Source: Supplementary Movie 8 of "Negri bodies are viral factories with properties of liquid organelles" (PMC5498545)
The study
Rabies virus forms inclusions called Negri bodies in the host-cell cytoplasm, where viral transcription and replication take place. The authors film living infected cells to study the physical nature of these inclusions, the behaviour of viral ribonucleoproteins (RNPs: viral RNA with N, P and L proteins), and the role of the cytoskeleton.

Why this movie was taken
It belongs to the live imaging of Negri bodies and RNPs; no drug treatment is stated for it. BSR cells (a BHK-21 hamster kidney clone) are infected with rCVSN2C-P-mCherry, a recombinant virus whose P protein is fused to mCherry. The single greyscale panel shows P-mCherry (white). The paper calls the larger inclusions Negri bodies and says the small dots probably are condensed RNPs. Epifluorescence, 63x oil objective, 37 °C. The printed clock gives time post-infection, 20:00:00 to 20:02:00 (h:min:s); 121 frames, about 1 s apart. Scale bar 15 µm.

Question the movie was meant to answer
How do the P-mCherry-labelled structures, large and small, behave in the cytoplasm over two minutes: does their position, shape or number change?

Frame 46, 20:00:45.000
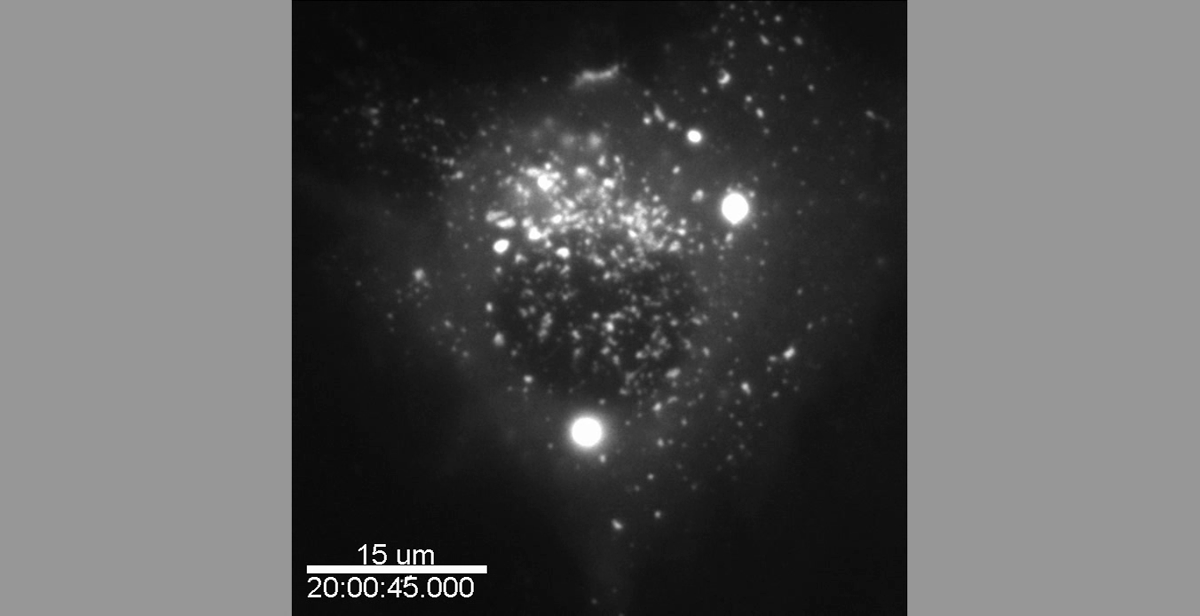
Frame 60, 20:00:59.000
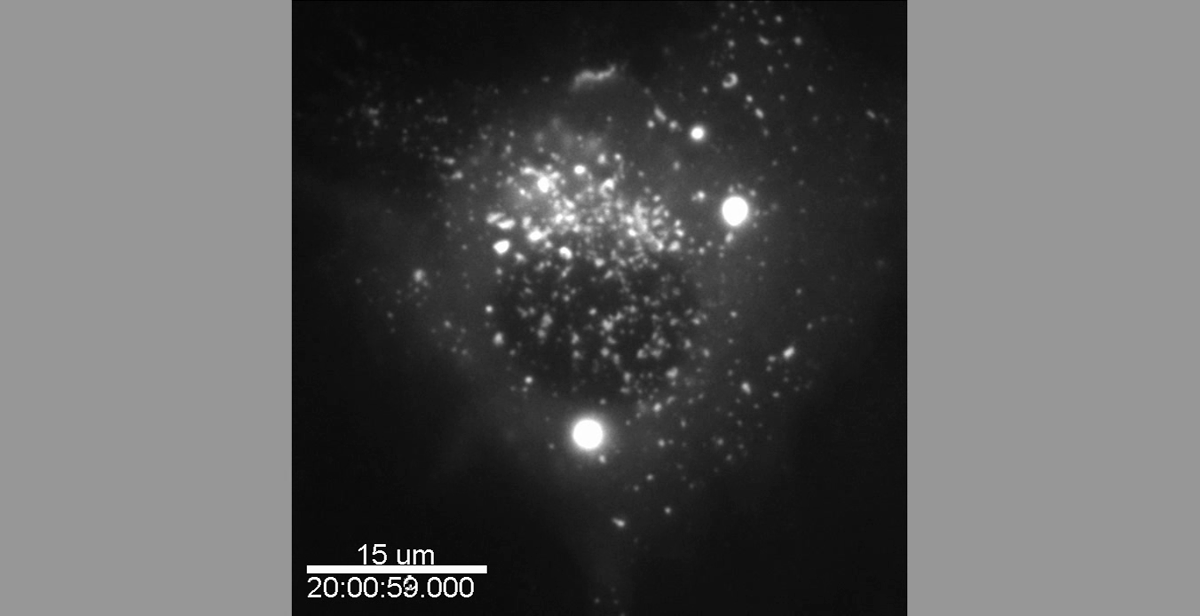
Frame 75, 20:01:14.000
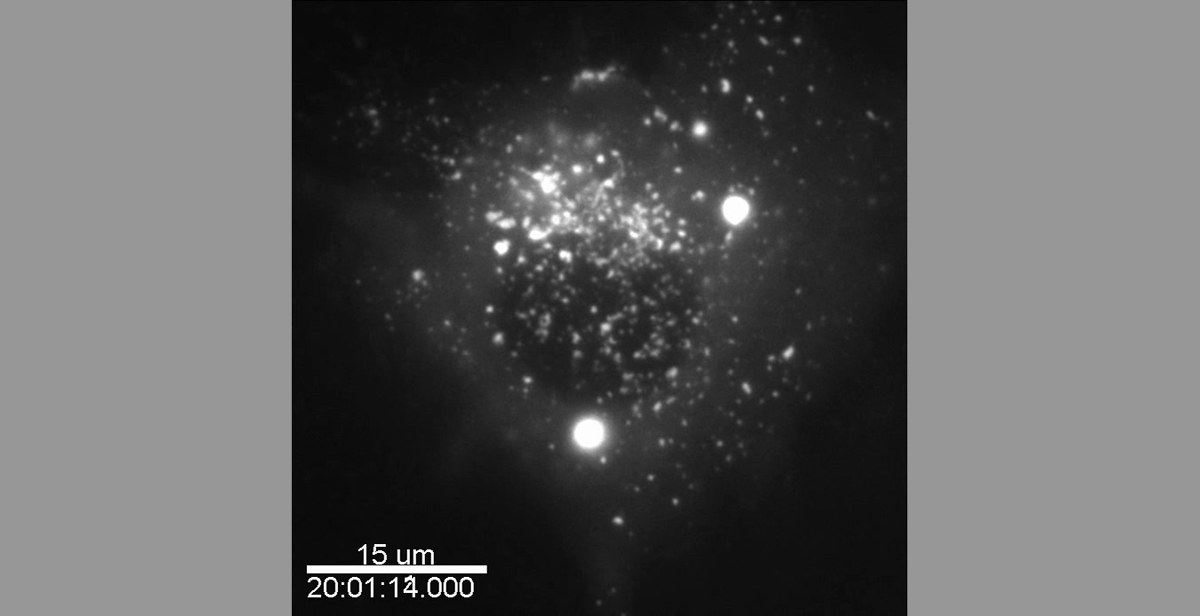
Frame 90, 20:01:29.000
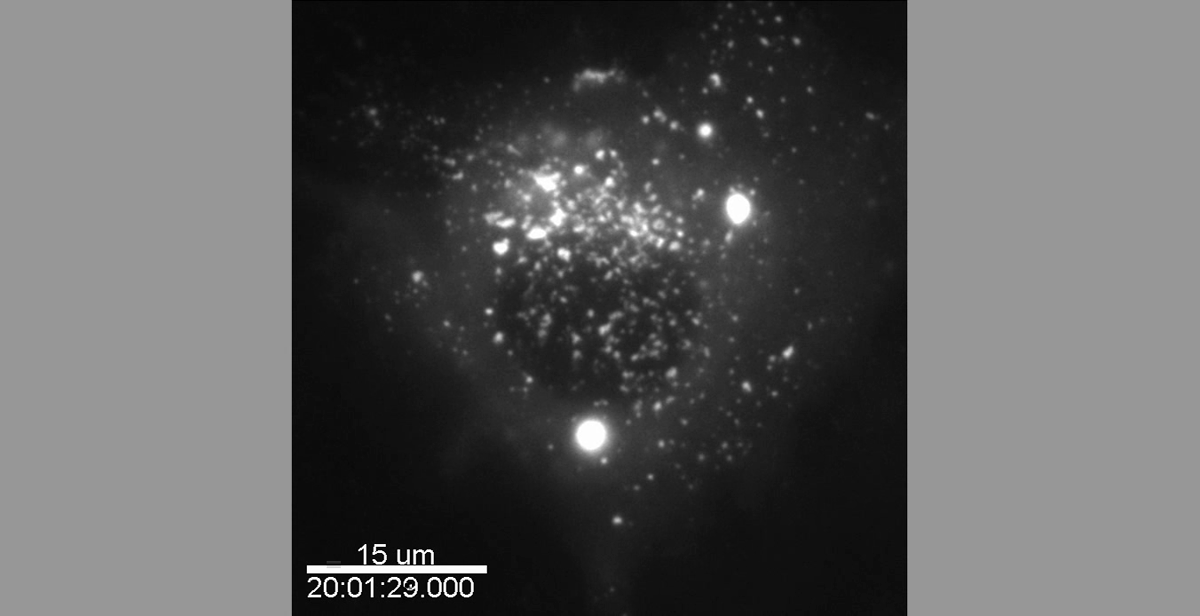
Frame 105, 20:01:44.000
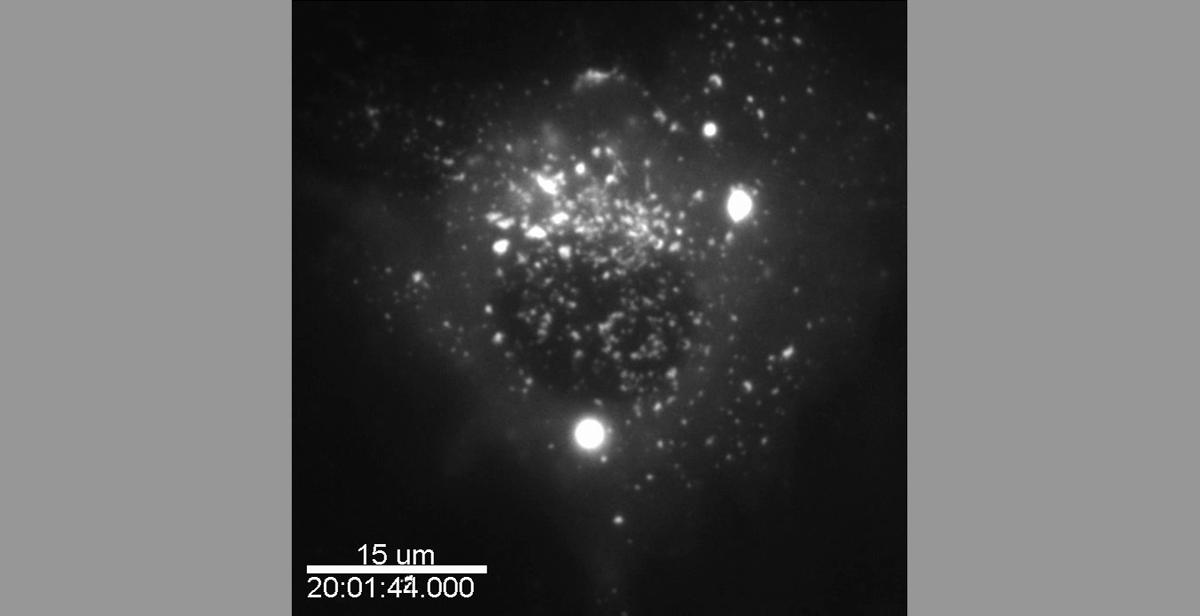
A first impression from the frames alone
One Negri body goes from nearly round to a lemon shape pointed at both ends and stays that way, while its neighbour of similar size stays round. Seen: the body is nearly round at first, has a one-sided lower taper on and off from about frame 35, and lengthens while narrowing from about frame 78. It partly recovers around frame 97 and is pointed at both ends from about frame 105 to the end, about 1.3 times longer than wide by the notes. The lower body stays round throughout. Established: a droplet governed by surface tension rounds up once it is free of force. Inference: two opposed point-like pulls would give this shape, for example filaments, membranes or RNPs leaving at opposite poles. A partly gelled interior, a wetted membrane or unresolved dots at both poles are alternatives. The narrowing argues against overlap alone. The two-pole shape suggests the cytoskeleton or membranes can act on a single factory.

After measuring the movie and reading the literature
One of two viral factories becomes lemon-shaped
In one cell, one of two large rabies virus factories moved about one micrometre and turned from nearly round into a narrower lemon shape within two minutes while the other stayed round; what stretched it, or whether it partly merged with a small dot, was not tested.

Negri bodies behave as liquid drops, so a free one should be round. This cell has two large ones. One of the two, beside the nucleus, becomes lemon-shaped; the other stays at 1.05 and never exceeds 1.09. The cause cannot be tested in this file: there is no filament or membrane label, no third dimension and no perturbation.

The image is saturated and bleaches, so I set the threshold in each frame to hold the round neighbour's area constant. The side body then goes from 29.1 x 26.1 to 33.3 x 24.3 px. The narrowing is 5-7%, half of what simple thresholds suggest. Its area returns to the starting value (577 and 576 px) but dips to 544 between, so it is not strictly constant.

The body also moves about 0.9 um. The cell as a whole does not, though two of the upper dots shifted early. A blunt lower tip exists from about frame 10-13 and lengthens as the body leaves a fixed streak below. By frames 82-86 the body is at 1.20-1.26. At frame 87 it reaches 1.47 in one step, then falls to about 1.3 in three seconds. The upper tip is stable from about frame 106.

That upper tip lies where small dots were. Area rises by 4% at frame 87, as contact or merging with a dot would give. A simulated round body with dots of measured brightness reaches only 1.05, and with tripled dots 1.29 without the narrowing. The simulation omits the real lower taper and had no positive control, so overlap alone is unlikely but not excluded. Rotation is also possible.

My best reading, at about even odds, is real deformation of a moving drop by local structure, with a dot adding to the upper tip. Microtubules are one candidate. In the tubulin movie 1 of 3 measurable bodies elongates from 1.23 to 1.71 and appears to lie on a fibre. But tubulin at its tips does not rise, one flank is as bright, and factories under nocodazole are strongly non-round in 2 of 2 cases. So microtubules are not established.

The paper already reports loss of roundness with membranes and reversible deformation at barriers, and its histogram covers these ratios. It cites this movie only for RNP transport. Stress granules are known to match the shape of microtubule gaps. What remains new is the time course of a single body. It needs unsaturated fast 3D imaging of many factories with labelled microtubules, actin and ER.

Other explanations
1. Overlap or merging with upper dots. For: the upper tip lies at the dots (y 186-190); area rises 540 -> 560 at f87 and 544 -> 576 later. Against as sole cause: dots of measured brightness on a simulated round body give extent ratio at most 1.05; tripled dots at most 1.29, against 1.35-1.47 observed, with width staying near 26 px against 23-24. Limits: the simulation starts from a perfect circle without the real lower taper, extrapolates the saturated interior, and was not run on a known stretched body as positive control; a hidden dot could be brighter. As whole effect 0.15; as contributor 0.5.
2. Rotation or tilt of an already elongated body. For: length rises while width falls; 2D only. Against: appearance of points and 1-3 s extension and partial reversal. 0.15.
3. Bleaching, saturation or focus as whole effect: the lower body, treated the same way, stays 1.05. 0.04. About half of raw narrowing is bleaching.
4. Membrane wrapping: a form of the best reading, not separable from filaments here.
5. Gelled interior: partial reversal in seconds argues against a rigid body; not excluded for the last 16 s. Remaining probability is for this and unlisted causes.

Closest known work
Nearest, opened: PMC5498545 (source): loss of roundness with membranes and reversible deformation at barriers, in the same system. PMC9106579 (passages opened): elongated stress granules match gaps in the microtubule network and high aspect ratios relax; a different organelle, mostly fixed-cell averages.
Also opened: PMC10088059 (passages): ER tubules at constrictions of dividing P-bodies and stress granules; outcome is fission. PMC9767369 (passages): late membrane wrapping and loss of sphericity of Negri bodies.
Abstract or opening only: PMC10191439 (stress granule bending rigidity), PMC13308056 (condensates bundle microtubules).
Left as new: a time course of one factory changing from about 1.1 to 1.37 with narrowing while it moves and a neighbour stays round (n = 1).

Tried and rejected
Thresholds 120-150: false high ratios before f33. Raw narrowing: replaced by matched thresholds. Overlap alone: simulated and not favoured, with the limits stated. Global drift or focus jump: not seen.
Movie 9 as no-microtubule control: rejected, bodies already misshapen; larger 2.14-2.22, smaller 1.9-2.12 with a noisy start and upward trend. Movie 7 second body: excursions to 2.43 not checked against the images, not used. Movies 3 and 7 as repeats: dropped, since bubbles or holes give another cause.
Movie 10: six start points gave five bodies; two had unstable areas and are not used (one of them tracked twice); three are reported. My first version said two bodies and omitted the third, the flat tubulin signal and the smaller nocodazole body; corrected here.

